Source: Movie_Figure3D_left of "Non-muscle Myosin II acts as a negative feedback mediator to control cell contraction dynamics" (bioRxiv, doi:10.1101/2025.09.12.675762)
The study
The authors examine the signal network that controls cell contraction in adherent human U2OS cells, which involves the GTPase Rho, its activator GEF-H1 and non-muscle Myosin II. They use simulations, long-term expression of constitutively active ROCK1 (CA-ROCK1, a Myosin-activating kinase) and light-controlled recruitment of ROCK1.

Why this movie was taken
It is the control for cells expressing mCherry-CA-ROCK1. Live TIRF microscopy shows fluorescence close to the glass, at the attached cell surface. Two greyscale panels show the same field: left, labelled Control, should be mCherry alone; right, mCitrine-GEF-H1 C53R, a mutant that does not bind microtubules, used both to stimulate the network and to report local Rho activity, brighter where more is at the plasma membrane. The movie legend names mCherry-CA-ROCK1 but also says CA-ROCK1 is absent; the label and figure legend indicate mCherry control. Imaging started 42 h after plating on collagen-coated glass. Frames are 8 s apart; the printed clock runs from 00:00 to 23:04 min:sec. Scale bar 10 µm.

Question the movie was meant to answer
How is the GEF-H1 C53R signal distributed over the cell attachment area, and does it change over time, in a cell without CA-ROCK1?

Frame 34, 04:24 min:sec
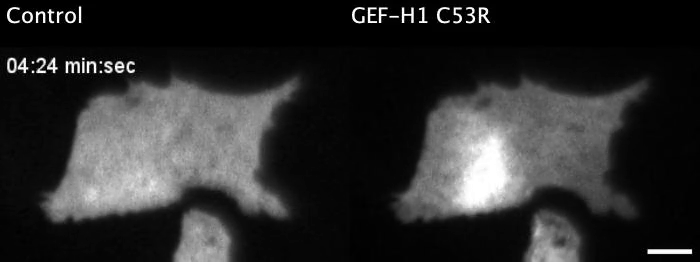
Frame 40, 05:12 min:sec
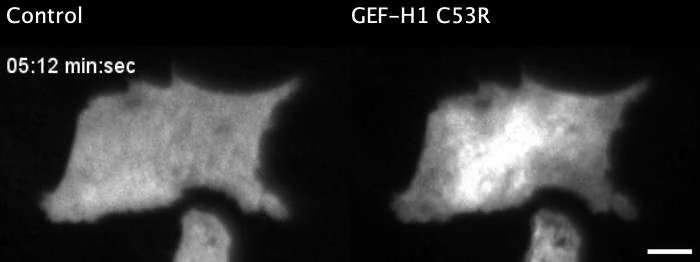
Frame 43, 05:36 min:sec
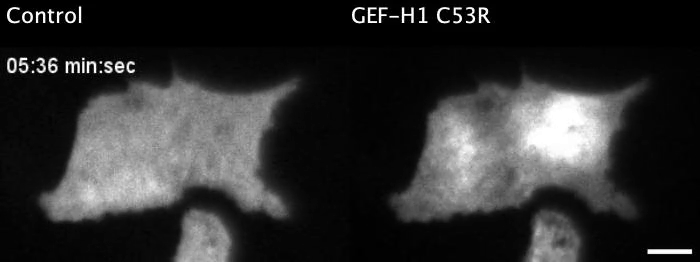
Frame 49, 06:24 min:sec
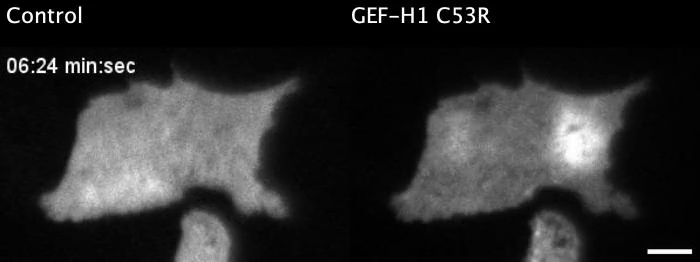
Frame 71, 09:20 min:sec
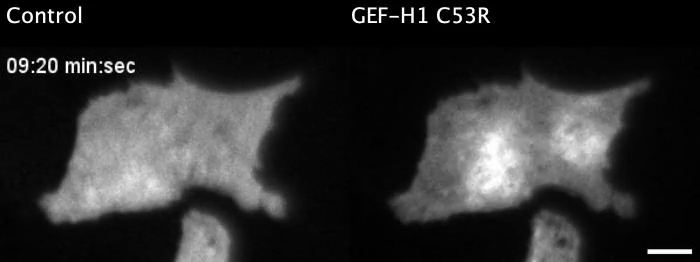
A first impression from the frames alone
Leftover GEF-H1 spots bridge successive right-end pulses, perhaps as a small re-entrant circuit around a fixed slit. The right end often does not go fully dark. At 3:12 the patch is a crescent around the slit, and at 7:12 a lower remnant coexists with a weak upper strip before the zone refills at 7:52. At 12:24 the lower inner side has cleared while the upper part is bright, and the margin rises at 13:28 before the next pulse. After the sixth pulse the residue dies completely (21:04), and the longest wait follows. This is compatible with activity circulating slowly around a local obstacle and re-entering, rather than each pulse starting anew. Waves pinned to obstacles are known in excitable media. Here it is inference, as two independently excitable edge sites would look similar.

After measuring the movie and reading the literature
Right-end pulses blink together; no circuit around slit
In this one control cell the right end lit up and went dark nearly all at once about every three minutes, seven times, with small short-lived leftovers, and no sign that activity circled the dark slit.

Not testable here: faster imaging, raw unsaturated data and extinguishing the leftovers. Within those limits, the leftovers the reader saw exist, but a circuit around the slit does not show up in this one cell.

The right end pulsed seven times, about every three minutes. In 7 of 7 gaps its average signal fell to near baseline. Small remnants outlived the main pulse: a crescent at frames 25-28, a lower spot with an upper strip at 55-57, an upper spot at 97-98. At the darkest moment 5 of 7 gaps held some residue, 2 to 7 um2 of about 340, and 31 um2 at frame 56; 2 of 7 held none. At a moderate threshold no pulse joins the next; at low thresholds most do. 'Often not fully dark' is thus true in a weak sense.

Rotation predicts a sweep around the slit over a period. Instead onset differs by 12-27 s around the circle in 7 pulses, and offset by 21-43 s in 6, against about 190 s between peaks. Winding around the slit is zero at four radii, bar one final frame. An artificial rotation was detected in every frame, a half mixture in about 30%, a quarter mixture in none, so a weak rotating part could escape.

Against a simple reading, timing is not uniform. The sector below and right of the slit starts first in 5 of 7 pulses and fades last in 5 of 6, but does both in only 3 of 6. New signal begins 5-14 um from the last remnant in 6 of 7 gaps and at the same place in 1. One pulse plainly came from the left. A brief winding, frames 61-72, lies 7 um from the slit, between the two territories; its cause is untested.

The two gaps without residue had the longest waits, 120 and 96 s. Across seven gaps rho is -0.83, but long gaps give more time to fade, and at a fixed time after switch-off the link is lost.

The other movies offer no matching obstacle. The source legend already says 'pulse- and wave-like'; Figure 3D's line crosses the other territory. Kamps 2020 reports pulses becoming recurring waves as GEF-H1 rises. Pinned PIP3 spirals are known in Dictyostelium and spiral Rho waves in frog oocytes.

What is left is a tentative margin pacemaker. Whether Myosin, adhesion or shape causes it is untested.

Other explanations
1. Rotation pinned to the slit: about 0.04. For: different margin spots lead or trail in different pulses. Against: zero winding at four radii. Control: injected full rotation scored in 100% of frames, half mixture in 28-30%, quarter mixture in 0%.
2. Non-rotating carry-over, residue seeding the next pulse: about 0.15 as an addition in some gaps. For: 1 of 7 gaps (f56) continuous in place, low-threshold joins. Against: 6 of 7 restart 5 um or more away; 0 of 7 joined at n=1.4. Sub-threshold carry-over is untested.
3. Two separately excitable edge sites (upper strip, right margin): about 0.4, compatible with the main reading; in the two gaps viewed (f99-104, f127-132) both brighten within about three frames. Not separable here.
4. Waves entering from the left territory: seen in 1 of 7 (f38-43); 3 of 7 (f102, 130, 165) start at the right end; the other 3 I did not classify.
5. Residue sets the wait: minimum residue against dark time rho -0.83, p=0.02, n=7 gaps, but longer gaps leave more time to fade. At fixed times after switch-off rho -0.11 and -0.22, not significant; n=7 cannot exclude a modest effect.
6. Artefact (focus, bleaching, saturation): about 0.03; mCherry is nearly flat.

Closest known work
Nearest: PMC7710677 (Kamps 2020, opened, keyword passages). Same network and group; Rho pulses that become recurring propagating waves as GEF-H1 rises, and focused wave fragments that merge or annihilate. Left as new here: only the small residues and the margin timing in one cell.
PMC11966648 (opened, keyword passages): Rho-GEF-H1-myosin model with oscillation and travelling fronts; 'spiral' in the passages read means a phase-plane state.
PMC9206115 (opened, keyword passages): true spiral Rho waves and phase defects in frog oocytes, actin/RGA-3/4 based.
PMC8479871 (opened, keyword passages): PIP3 spirals pinned at the contact perimeter in Dictyostelium; nearest to the reader's idea, but another molecule and organism.
PMC11378911 (not opened, abstract opening): excitable Rho in edge retractions.
Graessl 2017: the id I tried could not be opened.

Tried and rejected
Angular kymographs and threshold onset maps: no consistent rotation.
Space-time linking at five thresholds: result depends on threshold.
Residue-to-wait correlation: significant only for the measure tied to gap length.
Previous pulse duration or size against wait: no significant link, n=6-7.
Duty against edge distance: lowest at the rim (0.40), highest at 5-8 um (0.57), so there is no general edge effect, which does not help the margin idea.
Winding at other centres: up to 12 frames at 549,149 px (f61-72), about 7 um from the slit; other short runs near f15-22 and f82-88. These lie between the two territories, where unequal timing could produce them (inference); I did not test it further.
Other movies: first attempt spoiled by clock text and a moving edge. Redone at fixed spots: winding 0-2% in Figure1, 5% in Figure3D_middle, 9-17% in Figure5A-B (weak signal, coherence 0.76-0.83), which I treat as uninformative.

